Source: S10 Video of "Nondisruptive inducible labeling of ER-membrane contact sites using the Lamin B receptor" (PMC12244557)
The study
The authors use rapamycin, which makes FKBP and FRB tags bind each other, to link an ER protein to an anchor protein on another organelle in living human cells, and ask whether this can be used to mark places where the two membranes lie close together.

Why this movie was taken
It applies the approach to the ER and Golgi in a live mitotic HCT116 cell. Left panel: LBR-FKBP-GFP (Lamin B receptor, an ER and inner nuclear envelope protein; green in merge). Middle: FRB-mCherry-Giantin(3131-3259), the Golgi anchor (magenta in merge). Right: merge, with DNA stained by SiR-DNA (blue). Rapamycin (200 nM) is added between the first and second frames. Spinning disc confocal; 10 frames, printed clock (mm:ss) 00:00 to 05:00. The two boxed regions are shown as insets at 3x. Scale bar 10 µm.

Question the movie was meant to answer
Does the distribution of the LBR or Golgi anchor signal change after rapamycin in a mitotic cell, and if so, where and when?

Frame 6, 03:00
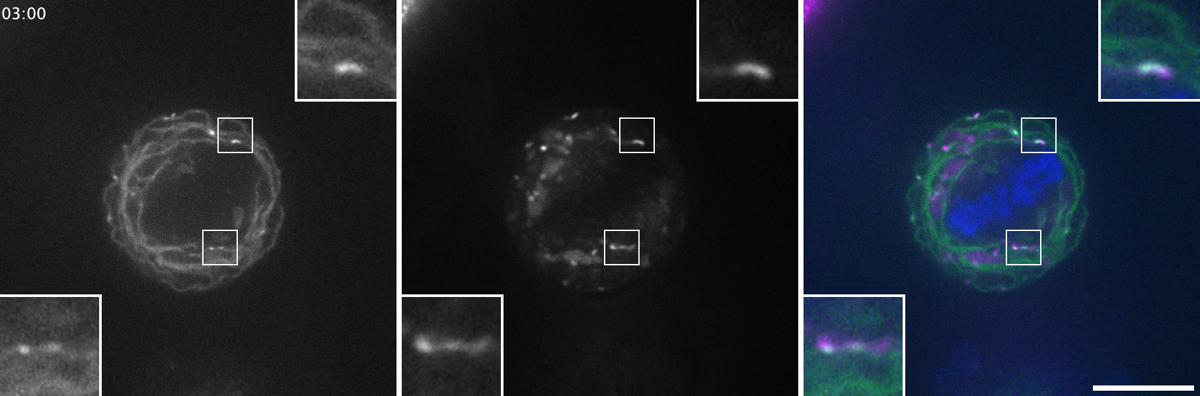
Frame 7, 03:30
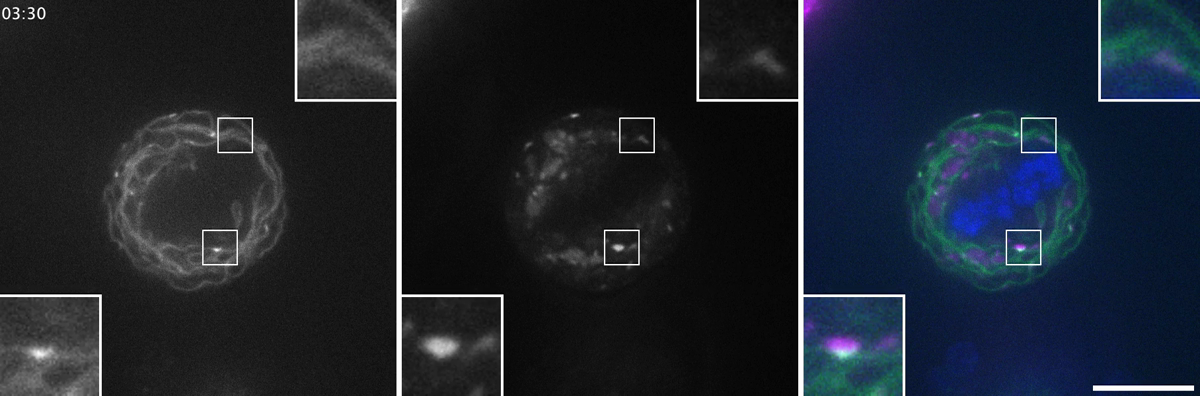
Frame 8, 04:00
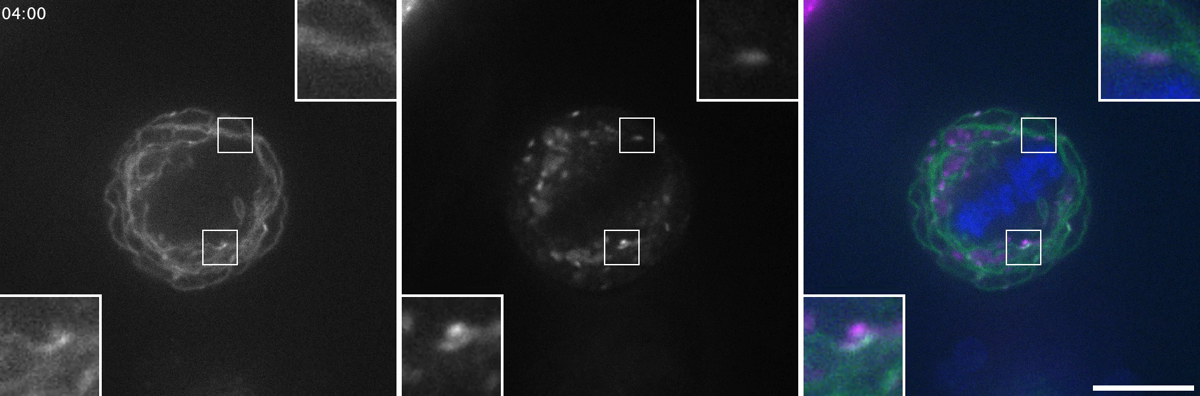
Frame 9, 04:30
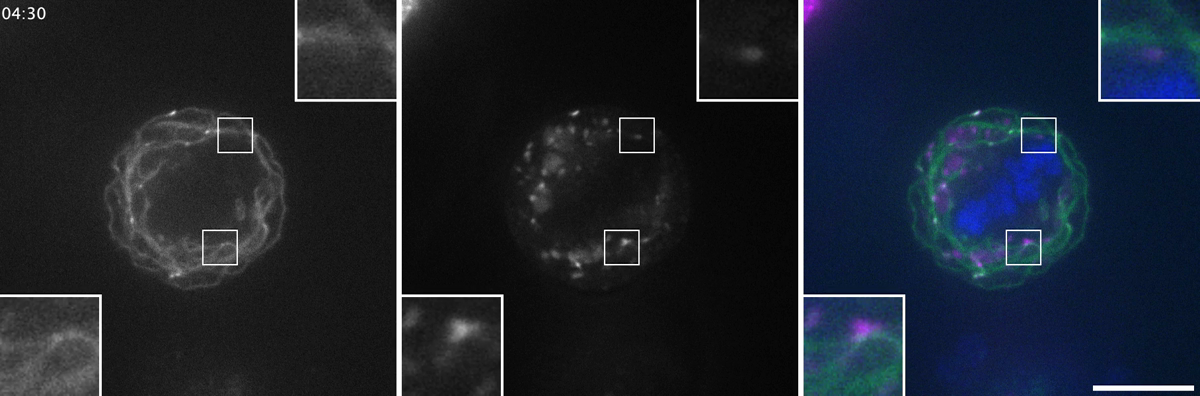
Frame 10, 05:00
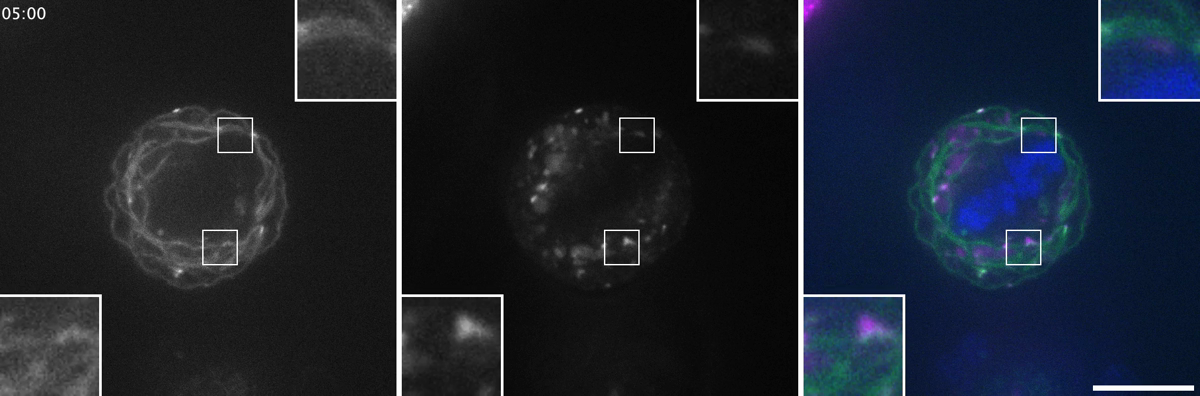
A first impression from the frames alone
LBR strip weakens while the Golgi spot it bordered stays bright. Seen: at 03:30 and 04:00 LBR forms a strong focus, then a strip, on one side of the lower Golgi element. At 04:30 the strip is largely gone and only a thin, slightly raised ER line remains, although the anchor spot is still bright and in view. Known: rapamycin-induced FKBP-FRB binding is very slow to reverse while drug is present, so captured LBR should accumulate rather than decline. In the upper box, LBR and anchor faded together, which defocus explains easily; here only LBR fades. Inference: the contact face may have rotated out of the section. Alternatively, the bridged membranes were pulled apart, crosslinked LBR-anchor pairs dispersed within one or both membranes, or a small bound piece of Golgi broke away with the ER. The last options would mean mitotic contacts can be remodelled despite a strong artificial tether.

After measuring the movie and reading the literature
Captured ER patch dims beside a Golgi fragment
Beside one Golgi fragment in one dividing cell, a patch of captured ER protein lost about half its brightness within 30 seconds while the fragment dimmed less and changed shape; the patch probably moved partly out of the thin optical slice, but this was not tested because only one slice was filmed.

What would settle this, a z-stack at 04:30, does not exist: the movie is one optical section. The cause is therefore untested, and the event is one Golgi element in one cell.

Rapamycin links LBR in the ER to a Golgi anchor. The first reader saw an LBR strip beside the lower Golgi element fade at 04:30 while the element stayed bright. The fading is real: bleach-corrected LBR excess falls by about half between 04:00 and 04:30, when whole-cell LBR falls 4%.

The strip is not lost, however. It stays above control bands, on the same face, and partly recovers at 05:00. Nor is the anchor unchanged. Its peak drops 24% and the tail that lay along the strip is no longer visible. How unequal the losses are depends on the mask. Re-segmenting the strip gives an anchor loss of 56%, but fixed masks at four thresholds give 21-23% against 50-52% for LBR. I trust the fixed masks, so LBR does fall more.

I then asked whether other anchored foci in this cell behave alike. Across 19 focus-intervals, LBR and anchor change together (r 0.69; 0.51 for 24 intervals at a lower cut-off), rising and falling, as movement through the section would give. Three intervals lose over 40% of LBR. In two the anchor falls as much; the third, with the anchor kept, is this same element. That counts against plain defocus here. The whole-cell pattern was also at its steadiest in this step.

The likeliest account, about 60%, is that the LBR-bearing face of a reshaping cluster turned partly out of the section. Rivals are spreading or partial peeling of the contact, and a split-off Golgi piece, about 15% each. No new double-labelled spot was found nearby, but one could have left the plane.

No other opened movie has a Golgi anchor. Strong 30 s losses are common in S6 on mitochondria and rare in S4 at the plasma membrane, but the detectors differ.

The paper uses this movie only to show puncta forming. It reports stable plasma-membrane clusters and attributes disappearance to movement through the plane. Figs 7 and 8 show LBR still on Golgi fragments in fixed metaphase cells at 30 min, so capture is not generally lost. The authors call the link essentially irreversible. Title and abstract searches found no report of such loss. One uneven dimming without depth data is not evidence of remodelling. Fast two-colour volumes would decide it.

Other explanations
1. A small Golgi piece carrying bound LBR separated (about 15%). For: anchor tail and strip are lost together. Against: 0 new double-labelled spots were found within 45 px of the element at f9 or f10, though a piece could leave the plane and f9 detection near the box edge is limited.

2. Bound pairs spread within the membranes, or the contact peeled partly open (about 15%). For: LBR loss exceeds anchor loss in all fixed masks; uncoupled loss only at this element. Against: strip remains on the same face and partly rebounds; authors call the link essentially irreversible, off-time 16 h, which does not exclude spreading.

3. Whole-cell focus change (about 5%). Against: highest frame-to-frame correlation at this step.

4. Bleaching, scaling or the time gap between colours (about 5% together). Whole-cell LBR -4% versus strip about -50%; exposure order is unknown.

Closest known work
Nearest opened: PMC12244557 (source). Same cell, probe and movie; explains disappearing clusters by movement through the plane, at the plasma membrane only. Left as new: one uneven loss at one Golgi element, cause untested; not enough to be a finding. PMC10951641 (passages opened): mitochondria-ER contacts expand in mitosis; different organelle, and no loss of a forced contact in the passages read. PMC13692045 (passages opened): reversible trap released by biotin; not mitotic contacts. PMC5988678 and PMC5853478 (abstracts only): split-GFP contact sensor; plant Golgi-ER tether. Searches returned no report of loss of a rapamycin-captured ER-Golgi focus in mitosis; the search covers titles and abstracts only.

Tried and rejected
Bleaching as sole cause. Whole-cell focus jump. Complete loss of strip. Anchor unchanged. Equal co-loss of anchor from the adaptive mask, not upheld by fixed masks. Departing double-labelled spot: 0 found nearby. My earlier use of large swings at other foci as support is narrowed: among strong losses at anchored foci, 2 of 3 were coupled to the anchor, unlike this element. Cross-movie counts use a permissive detector with nearest-maximum matching, and S4 a different threshold, so they are not a fair rate comparison.

